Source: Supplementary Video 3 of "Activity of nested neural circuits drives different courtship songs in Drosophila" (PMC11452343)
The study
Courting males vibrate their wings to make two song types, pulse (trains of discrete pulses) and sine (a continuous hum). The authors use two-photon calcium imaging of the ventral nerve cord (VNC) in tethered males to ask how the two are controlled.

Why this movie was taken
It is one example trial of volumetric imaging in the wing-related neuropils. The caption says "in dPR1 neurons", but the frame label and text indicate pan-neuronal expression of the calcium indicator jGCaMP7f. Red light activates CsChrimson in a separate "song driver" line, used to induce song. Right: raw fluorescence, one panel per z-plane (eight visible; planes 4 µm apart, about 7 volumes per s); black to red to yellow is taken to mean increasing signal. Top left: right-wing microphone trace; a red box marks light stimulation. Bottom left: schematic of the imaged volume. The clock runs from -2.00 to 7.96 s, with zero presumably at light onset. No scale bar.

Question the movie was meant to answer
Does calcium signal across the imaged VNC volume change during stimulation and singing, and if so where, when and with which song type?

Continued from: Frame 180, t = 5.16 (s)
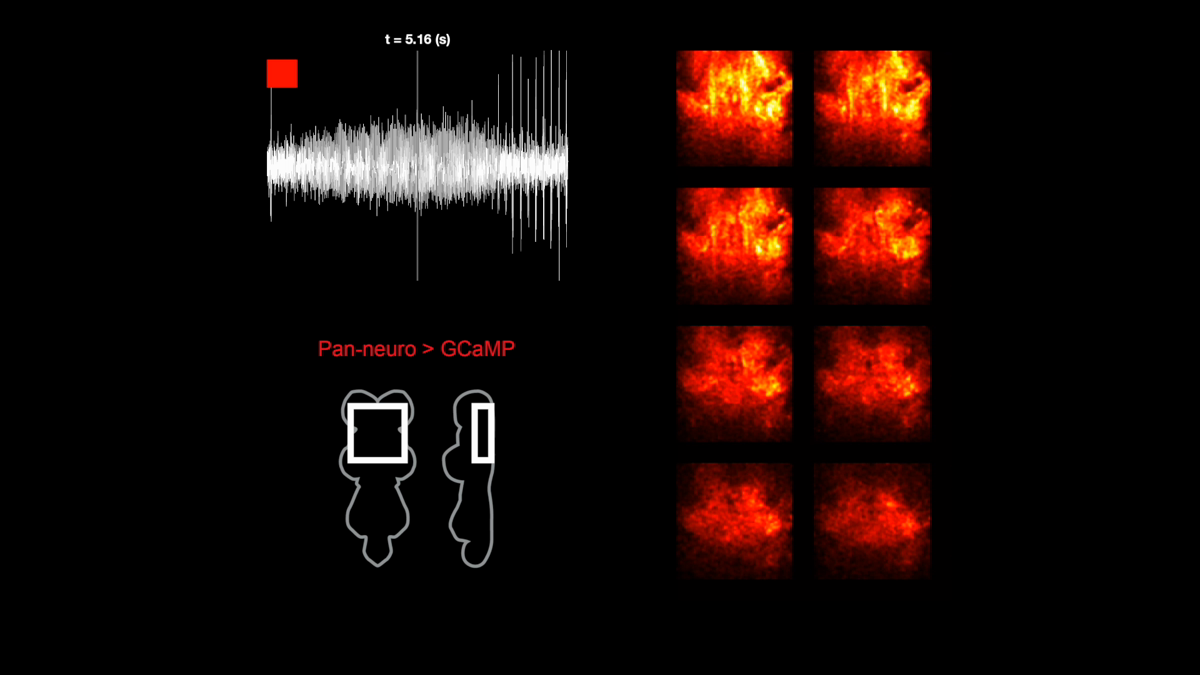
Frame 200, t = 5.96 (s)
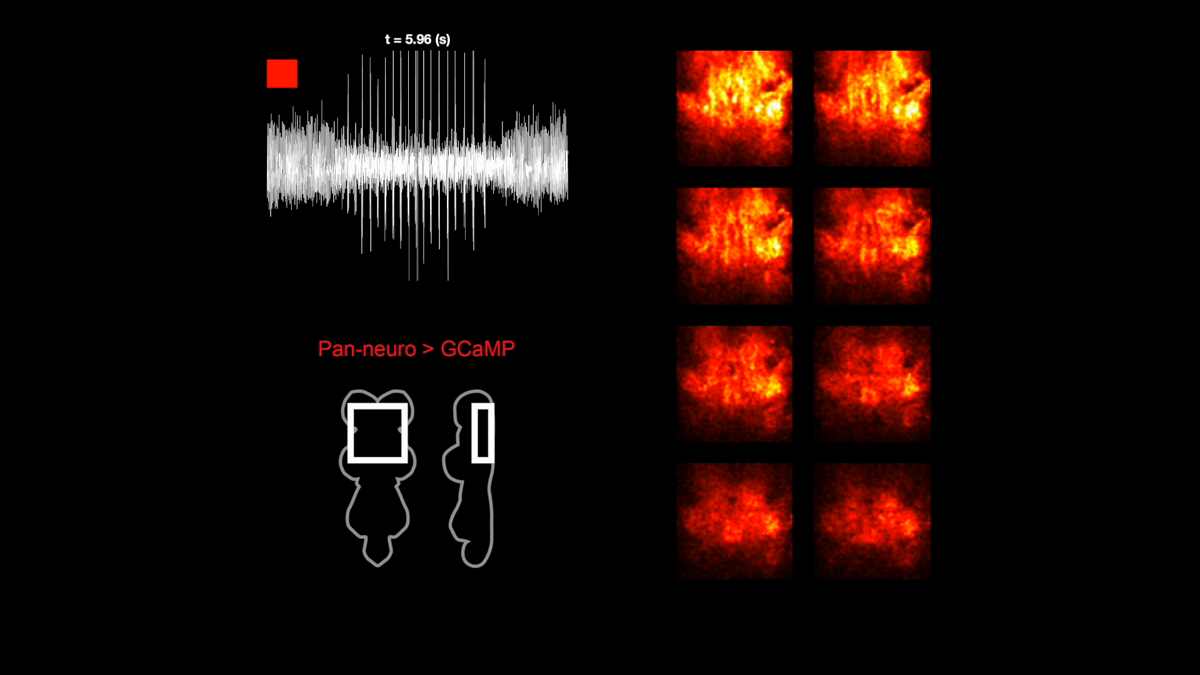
The wing network has switched from sine back to pulse under unbroken red light. The male's hum stays strong until about 5.45 s and gives way near 5.5 s to pulses starting at about 5.6 s, mostly spaced 40 ms apart. The first is weaker and followed by a longer gap, but the rest are loud, suggesting that the pulse circuit re-engages within a cycle or two. The upcoming trace shows the last pulse near 6.3 s after a lengthened interval, then about 0.1 s of near-silence before another hum. This repeats the previous pulse-to-sine sequence, consistent with waning pulse excitation releasing sine.

By 5.96 s, the posterior midline streaks are back to about 120% above baseline in deeper planes, from about 80% in the hum, and the lateral neuropil behind the dark gap has risen from about 69 to 90% in shallow planes. The midline signal is already climbing in the volume shown as the first pulses arrive, so this neuropil re-engages at about the time of the switch, not well after it. Neither change needs cord movement, which is negligible here. Calcium elsewhere stays high and nearly flat, consistent with a largely shared network plus these pulse-preferring regions.

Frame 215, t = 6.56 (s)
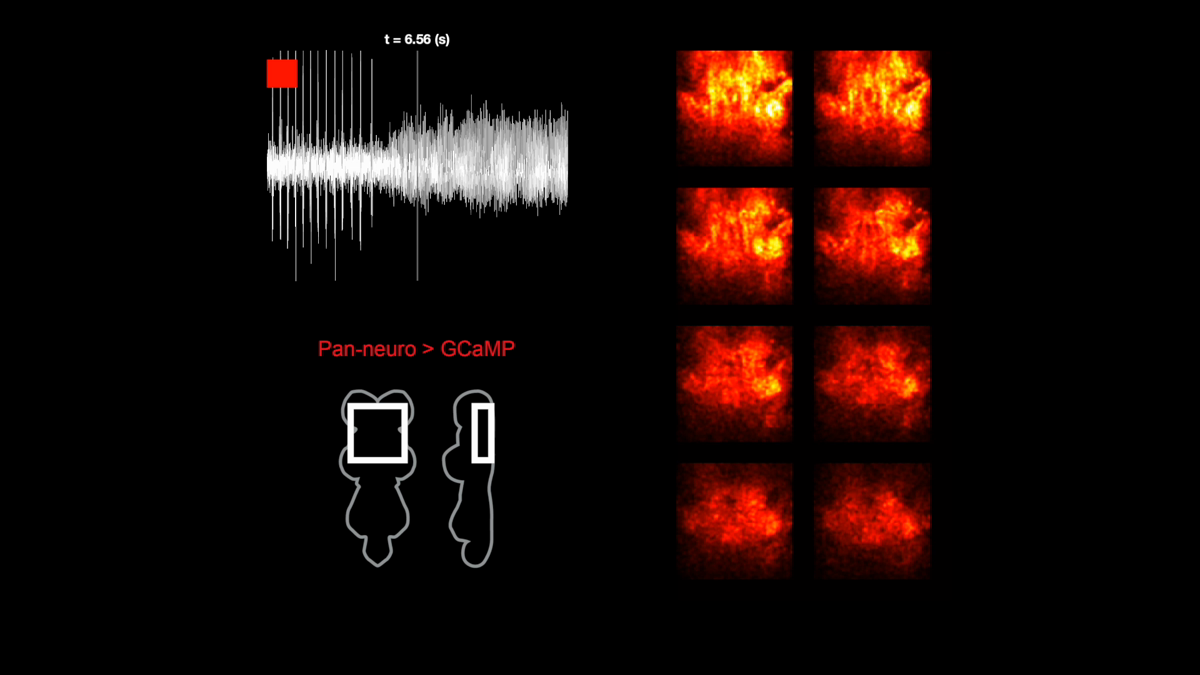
The wing network makes its third switch from pulse to sine under unbroken red light. The male's pulse intervals stretch from about 40 to nearly 60 ms before the last pulse near 6.3 s. After about 0.1 s of near-silence a hum begins near 6.4 s, is still swelling at 6.56 s, and continues strongly through the upcoming trace. This repeated slowing, pause and gradual build-up fits pulse excitation waning until sine escapes suppression, though the sound alone cannot show inhibition.

Both pulse-preferring regions fall together. The posterior midline streaks drop from a peak of about 125% above baseline near 6.1 s to about 93% in deeper planes, and the lateral neuropil behind the dark gap from about 90 to 79% in shallow planes. Only 0.15 s of hum has passed, so both are probably still falling, slowed by the indicator's own decay. Most of the remaining network changes little, so the driver's input has not failed; the pulse-related part of the network is withdrawing while the rest stays active.

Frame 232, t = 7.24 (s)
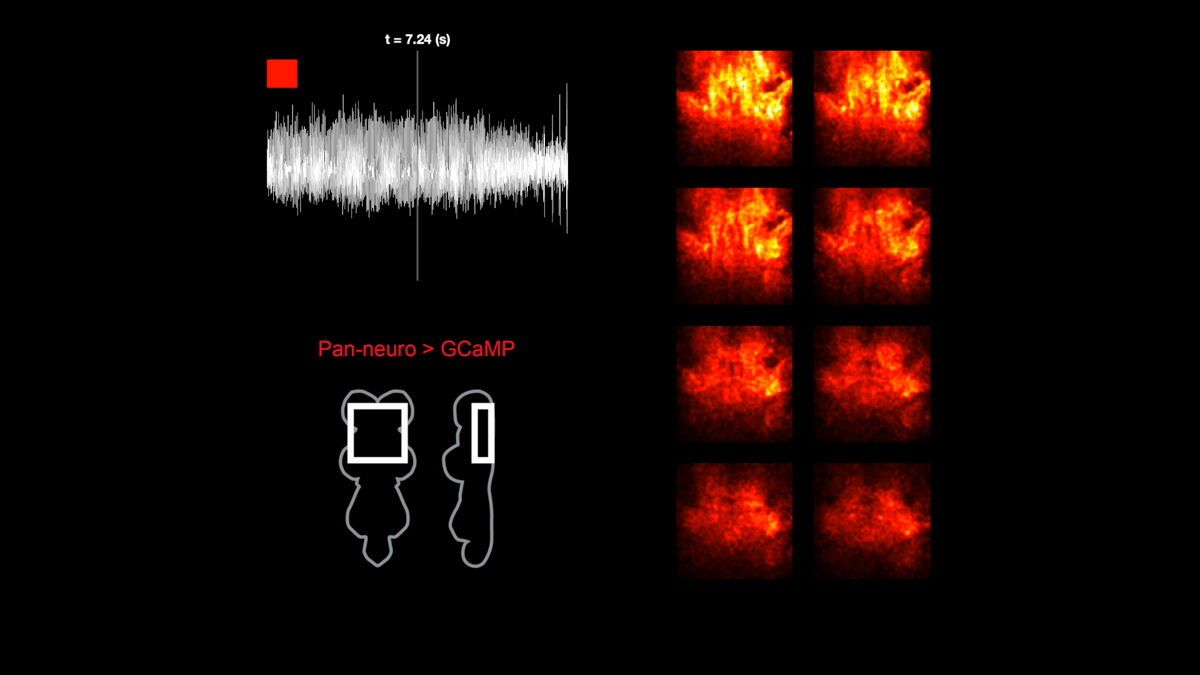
The wing network holds its third sine bout under unbroken red light. The male's hum has lasted about 0.85 s and remains strong. The upcoming trace shows it fading from roughly 7.6 s, before pulses about 40 ms apart begin near 7.9 s, making this the longest sine bout so far at about 1.4 s. Those first pulses grow over several cycles, so the pulse circuit does not always re-engage as abruptly as at the earlier switches. Pulse drive may rebuild more gradually here, though wing position could also matter.

The pulse-preferring regions have finished falling and settle on a plateau. The posterior midline streaks are down to about 75% above baseline in deeper planes, and the lateral neuropil behind the dark gap to about 70% in shallow planes, matching both earlier sine bouts. A plateau well above rest, long after the last pulse, cannot be leftover indicator signal, so neurites in these regions remain partly active during sine. The anterior tracts stay as bright or slightly brighter, again pointing to a largely shared network with graded differences between songs.

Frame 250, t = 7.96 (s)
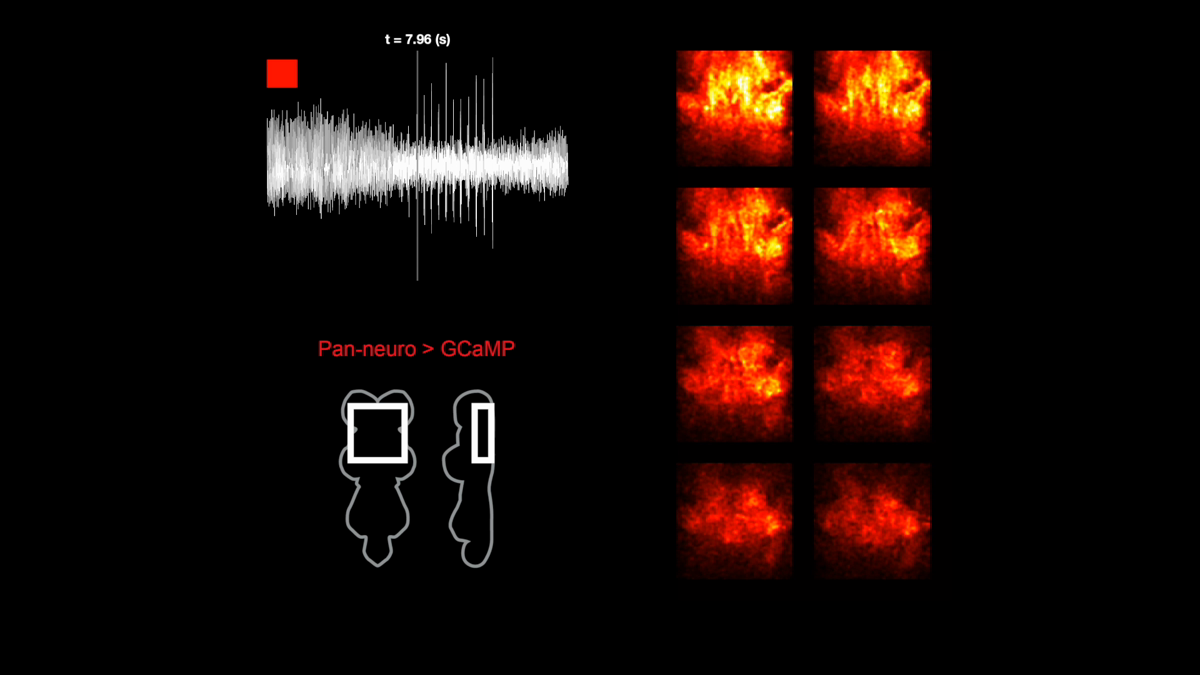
The wing network is making its third switch from sine back to pulse, still under red light, as the movie ends. The male's hum weakens from about 7.6 s and collapses near 7.83 s. After a gap of under 0.1 s, the first weak pulses arrive at about 7.9 s. The upcoming trace shows roughly ten more, about 40 ms apart and uneven in loudness, ending near 8.4 s before another faint hum begins to swell. Pulse timing is therefore steady at once while loudness varies, again suggesting separate control of rhythm and amplitude.

The posterior midline streaks jump from about 75 to 94% above baseline in deeper planes with the first pulses, the largest rise in the network, while the lateral neuropil behind the dark gap has gained only a little. Only one volume covers this, but it matches the start of the two earlier returns to pulse. Overall, the trial shows broad, sustained calcium elevation during both songs, with a pulse preference in these two regions that follows every switch. One trial cannot say how general this is, or whether it reflects premotor drive or wing feedback.

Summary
The male's wing premotor network, in the dorsal thoracic nerve cord, turns courtship drive into wing-muscle patterns for pulse or sine song. Before light onset he is silent, and pooled jGCaMP7f signal first declines slightly in posterior regions, then levels. CsChrimson should depolarize the song-driver neurons from about 0 s. Calcium rises first at the anterior end, in the first volume after onset, and from about 0.2 to 0.3 s in the posterior midline and lateral neuropil; audible pulses follow at about 0.55 s. They continue until about 2.7 s, growing louder until about 1.2 s, while calcium climbs to a peak near 2.2 s.

Under unbroken light he then alternates: sine from about 2.75 to 3.7 s, pulse to 4.4 s, sine from 4.55 to 5.5 s, pulse from 5.6 to 6.3 s, sine from 6.4 to 7.83 s, then pulse again from about 7.9 s. Calcium stays broadly elevated throughout. Descending or local drive probably keeps a largely shared network active, while internal dynamics select the song, perhaps the mutual inhibition and rebound excitability found in other work (PMC10600009).

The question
The movie largely answers it for this trial. Calcium changes with stimulation and singing: 0.08 s is close to baseline except anteriorly, 0.48 s shows the rise in most regions, and 2.48, 3.76, 5.96 and 7.96 s show it sustained across planes. Both songs accompany high calcium. Two regions follow song type at every switch. Averaged over depth, a pair of posterior midline streaks is about 80 to 85% above baseline in each of the first three pulse bouts and about 50% in each sine bout. Lateral neuropil behind the dark gap is about 100 to 108% in pulse and 76 to 81% in sine. Anterior tracts and the opposite lateral neuropil show no consistent difference, and cord movement is too small to explain the pattern. No sine-specific region emerges. One trial, indicator lag, possible wing feedback and no light-only control leave cause and generality open, and dPR1 cannot be isolated.

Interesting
First, the pulse preference is graded. Both regions dim in sine but settle well above rest. In the companion single-type recording, the dPR1 signal also tends to rise with pulse bouts and stay above baseline during sine, so dPR1-like cells could contribute to the midline streaks. I am confident of the pattern, unsure of the cells. Imaging dPR1 in the same field would test it.

Second, pulse intervals lengthen before all three pulse-to-sine switches completed by 6.56 s, from about 37 to 40 ms up to 50 to 60 ms. In the first bout, posterior calcium also starts to slip before the last pulse. Sine then swells in, after a brief quiet in the later two. Waning pulse excitation may release sine. I am sure of the slowing, unsure of its cause. Blocking inhibition in candidate neurons across many switches would test it.

Third, loudness more than doubles from 0.55 to 1.2 s while the interval stays near 37 ms. Rhythm and force may be controlled separately, but wing position could explain this. I am moderately confident. Wing tracking with muscle or motor-neuron recording would distinguish these.

